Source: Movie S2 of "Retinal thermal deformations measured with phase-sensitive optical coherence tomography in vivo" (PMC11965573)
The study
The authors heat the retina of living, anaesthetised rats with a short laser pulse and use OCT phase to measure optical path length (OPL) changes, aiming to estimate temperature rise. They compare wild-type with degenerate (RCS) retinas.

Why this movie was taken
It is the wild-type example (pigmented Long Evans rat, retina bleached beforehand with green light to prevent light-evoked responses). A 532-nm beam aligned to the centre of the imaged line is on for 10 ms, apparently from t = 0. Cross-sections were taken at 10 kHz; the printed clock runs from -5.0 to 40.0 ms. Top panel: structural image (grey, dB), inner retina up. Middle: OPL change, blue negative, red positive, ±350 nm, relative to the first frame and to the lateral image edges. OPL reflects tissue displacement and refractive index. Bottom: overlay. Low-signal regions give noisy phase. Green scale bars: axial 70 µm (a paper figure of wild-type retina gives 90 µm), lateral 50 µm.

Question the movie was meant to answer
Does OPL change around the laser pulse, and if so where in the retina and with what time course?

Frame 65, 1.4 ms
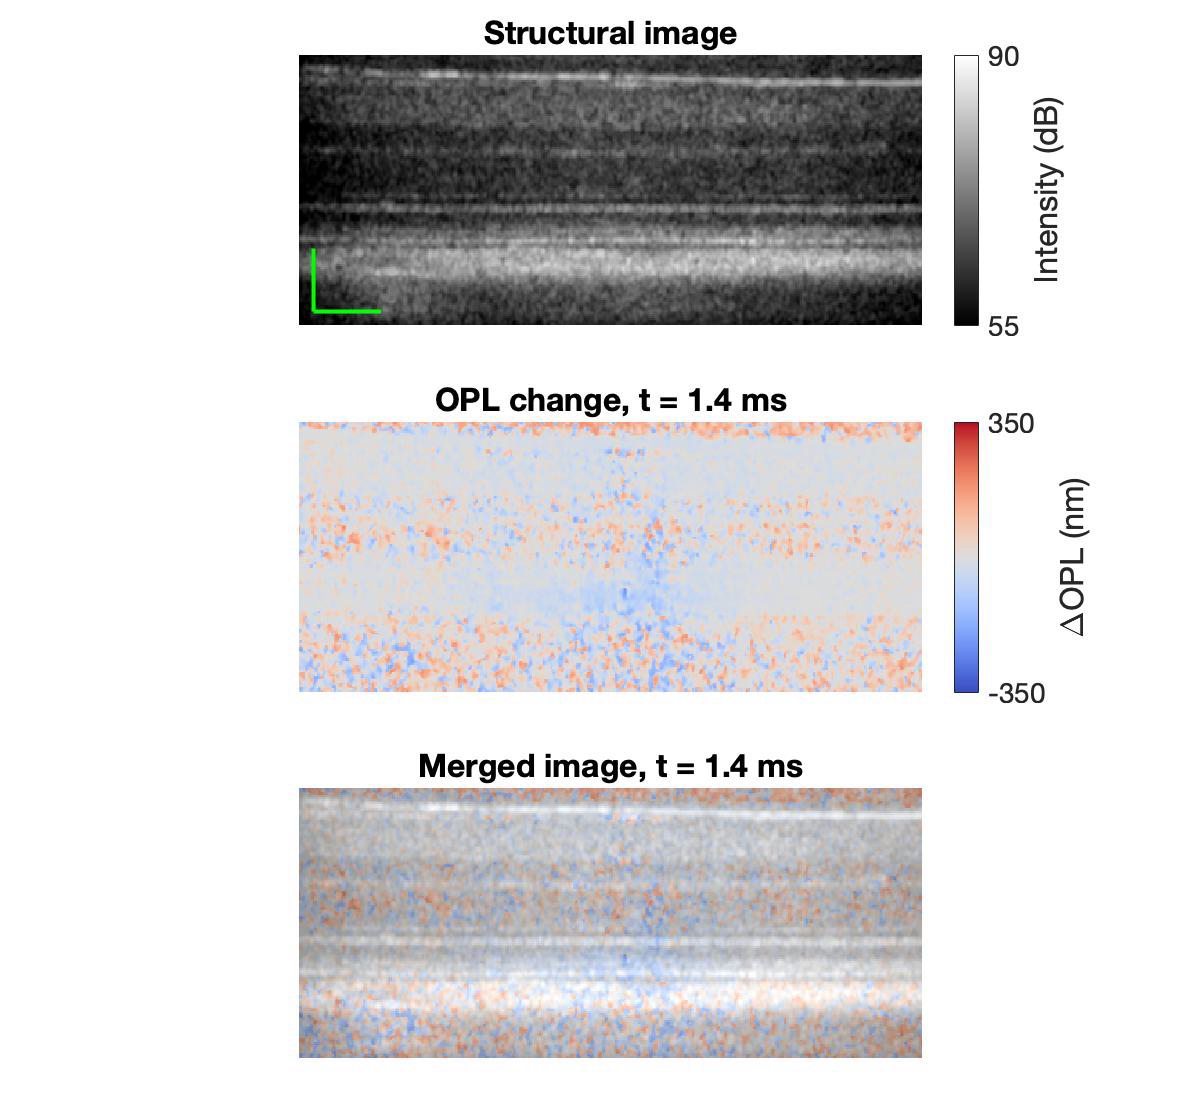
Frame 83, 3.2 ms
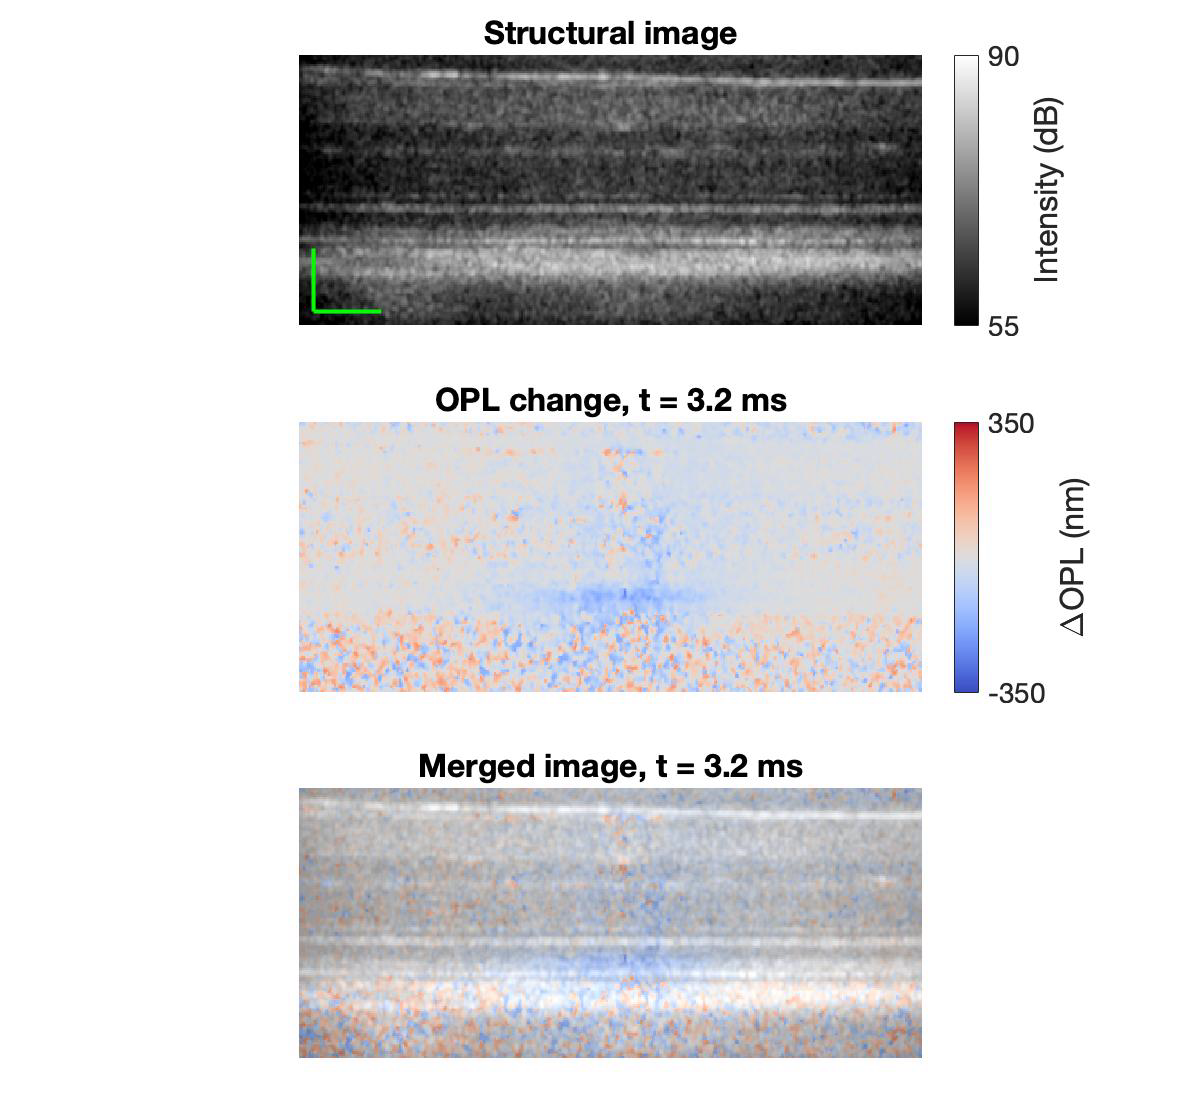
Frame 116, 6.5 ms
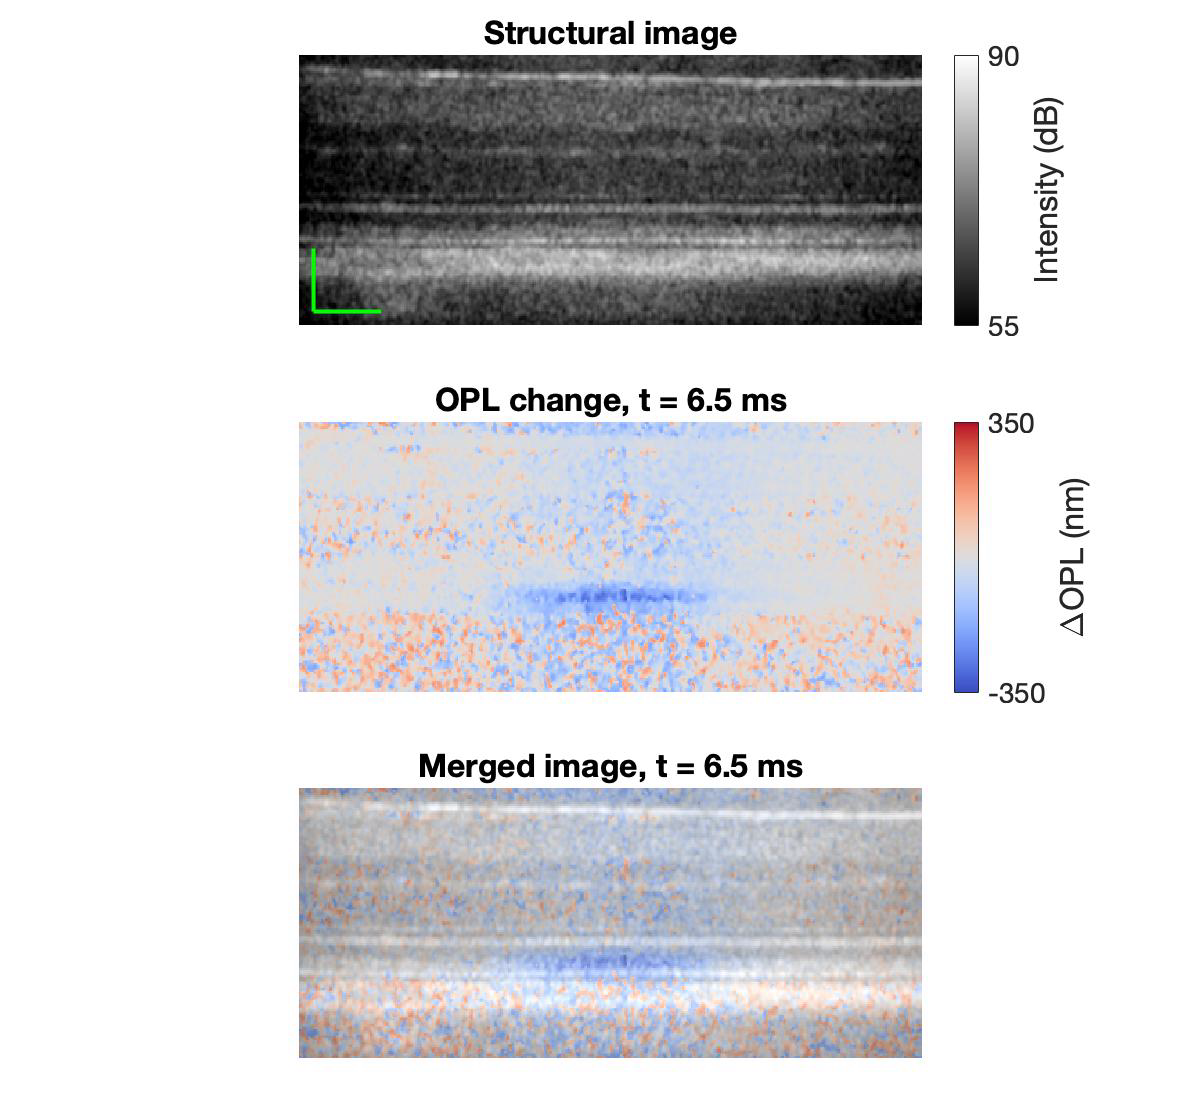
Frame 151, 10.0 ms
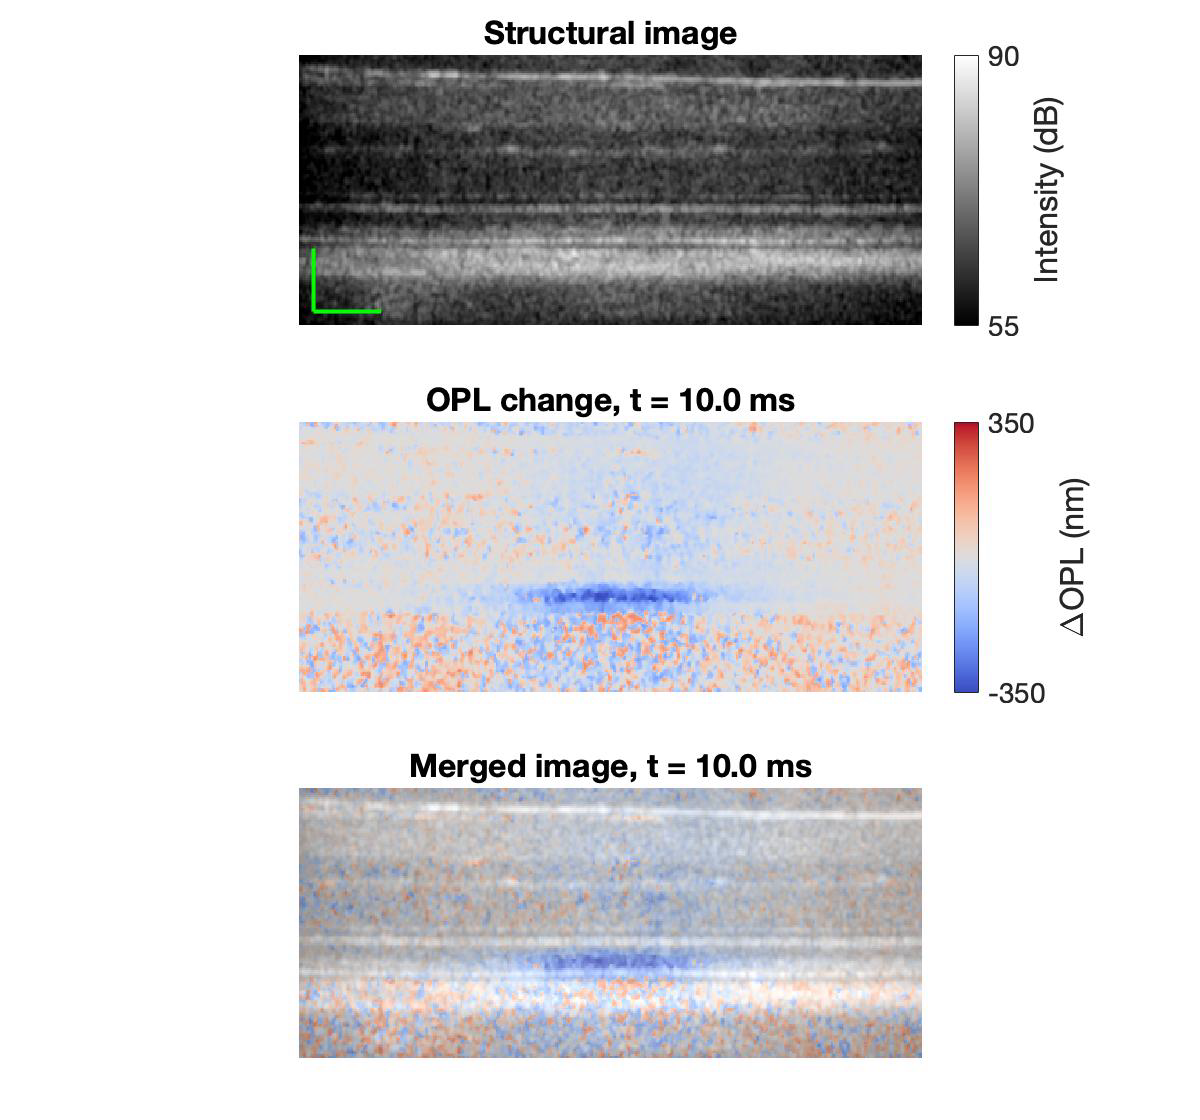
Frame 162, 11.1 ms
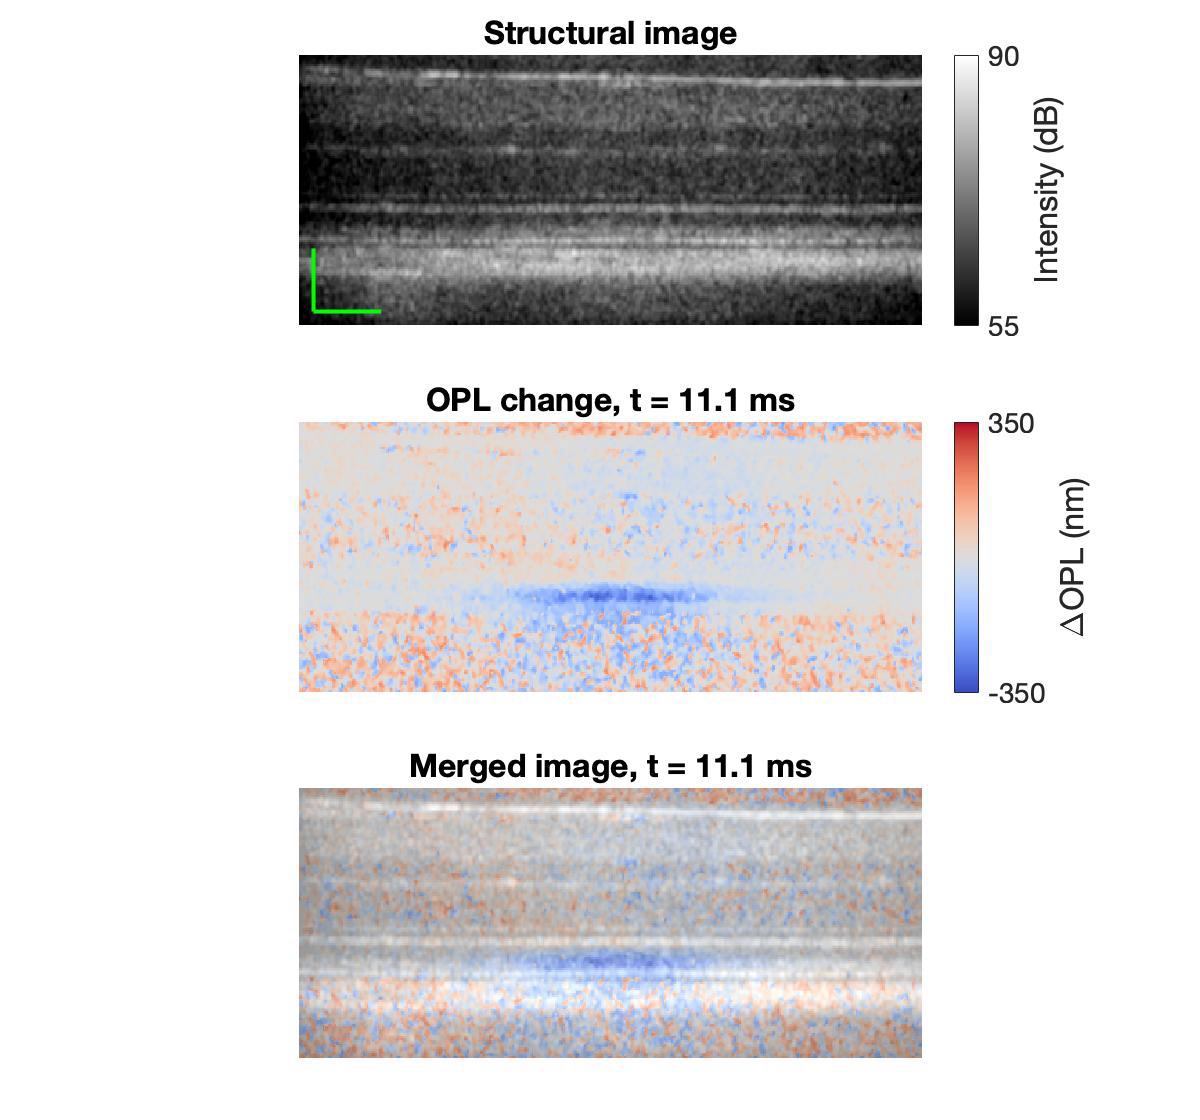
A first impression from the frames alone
The shared retinal lift follows laser on/off, not accumulated heat. Seen: the layers shift together by about 20 nm at 0.8-1.4 ms. They then stay at 20-45 nm while the outer-segment-tip change grows to about 300 nm. Within 1-2 ms of laser-off they let go, although the tips still hold about 245 nm at 11.1 ms. Inference: a lift set by stored heat should keep growing and then decay slowly. A lift set by heating rate should form a plateau and collapse, as this one does. Rapid expansion that raises pressure in fluid around the outer segments, which then leaks away (poroelastic or viscous drag), would give this behaviour. If so, one movie holds both a rate-like and a heat-like signal, and fitting temperature to tissue position alone could mislead. A beam-synchronous phase offset is the main alternative.

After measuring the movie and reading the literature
Heated retina lifts briefly, then lets go
In one healthy rat retina, the layers above the light-sensing rod tips were nudged up within a couple of milliseconds of laser heating and dropped back about one millisecond after the laser stopped, although the tips kept most of their shift, as if the tissue between them passes on fast movement and yields to slow movement.

Limits first. This is one pulse in one wild-type recording. A second wild-type animal, other pulse lengths and a static scatterer could not be tested. One other wild-type rat, Fig. S4D, has slightly positive change above the outer segments at 10 ms.

The first reader saw the neural retina lift early, stay at 20-45 nm while rod tips moved about 300 nm, and let go soon after laser-off. Decoded to nanometres, the core holds near the photoreceptors. IS/OS lifts 18 nm at 1 ms and 40 nm at 9.7 ms, and is back by 11 ms, while the tip keeps 249 of 294 nm. The release exceeds its null in 5 of 7 layers, by most at IS/OS (61 against 8 nm), and not in INL or NFL. It is a bell centred on the beam, broader than the tip signal and fading inward, like mechanical spread. 'Shared' is too strong: release is complete in only 2 of 7 layers, IS/OS and ELM, and a larger late lift follows in the inner retina.

The heating-rate reading is half right. Tip speed falls fourfold during the pulse while the lift does not. At IS/OS the tip trace passed through one relaxation of 2.6 ms gives R2 0.95-0.96 at every drift order; a scaled copy gives 0.13 to 0.68. The IS/OS-to-tip ratio falls from about 0.3 to 0.11, whereas the matching ratio in degenerate retina rises, and there a scaled copy beats the filter in 4 of 4 layers. This argues against a beam-synchronous offset.

The same test also weakens the claim. Without drift the filter works in only 2 of 7 layers. With drift, a memoryless mix of three outer traces equals it in most inner layers and reaches 0.89-0.93 at IS/OS. Onset and release give different gains. So transient coupling is favoured at IS/OS and ELM, not proven, and its cause (fluid drainage, viscous matrix, viscoelastic cilium) is untested.

A rod light response shares the wild-type/RCS contrast, but the retina was bleached and the known rod contraction lasts seconds.

The paper plots the IS/OS release in Fig. 1e, calls motion above IS/OS negligible, and models a soft elastic layer whose simulated IS/OS recovers slowly. The fact is partly printed; the time-dependent reading is what I did not find. Deciding tests: IS/OS traces from the other wild-type rats, and pulses of different length and power.

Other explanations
1. Memoryless (elastic) mechanics driven by several heated layers, including the authors' soft-layer model, plus slow motion: about 0.33. For: three outer traces reach 0.89-0.93 at IS/OS and match the filter in inner layers once drift is allowed. Against: needs more free terms yet fits IS/OS and ELM less well; such traces may themselves contain the fast part (inference); the authors' simulated IS/OS recovers slowly (read by eye).
2. Beam-synchronous phase artefact: about 0.07. For: tight timing. Against: absent in RCS (fitted fast terms 1-10 nm in inner layers, opposite sign); the bell fades inward and is broader than the tip signal, while the beam is a sharp-edged disc (Fig. S2).
3. Light-evoked rod movement: about 0.06. For: RCS lacks photoreceptors, so it does not exclude this. Against: retina bleached; published rapid rod contraction persists for seconds.
4. Coincident eye or pulse motion: about 0.09. For: n = 1, large drifts, opposite sign in Fig. S4D. Against: IS/OS off-step about 8 times its largest null step and beam-centred; Fig. 1e, if another trial, shows it too.

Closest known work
Nearest: PMC11965573 (opened, source): same data; plots the IS/OS trace, explains confinement with a soft elastic layer. Left as new: reading the fast release and falling IS/OS-to-tip ratio as time-dependent coupling, and its contrast with RCS.
PMC4894600 (opened, passages): ex vivo porcine photocoagulation, displacement reversing after laser-off; 80 B-scans/s and 25-200 ms exposures, so a 1-3 ms release is not resolved.
PMC12775420 (opened, passages): millisecond rod outer-segment contraction in rats; light-evoked, persists for seconds.
PMC11186825 (search abstract only): slow light-evoked deformation, no laser heating.
PMC6175325, PMC13008352 (search abstracts only): poroelastic or viscoelastic tissue and cell mechanics, the known kind; not heated retina.

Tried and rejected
Pure rate law: R2 0.34-0.46 and the wrong shape during the pulse. Scaled tip copy at IS/OS: 0.13 to 0.68 with rising drift order. Laser-gated box with its own lag: 0.86-0.87. Not rejected: memoryless mix of tip, mid-OS and RPE traces, 0.89-0.93 at IS/OS. One relaxation for all seven layers without drift: fails in five. Common artefact step: wild-type fast terms -16 to -52 nm, none of that sign in RCS. First RCS decode used the wrong geometry, redone. Searches on retinal viscoelastic, poroelastic and photoreceptor mechanics found no matching report.

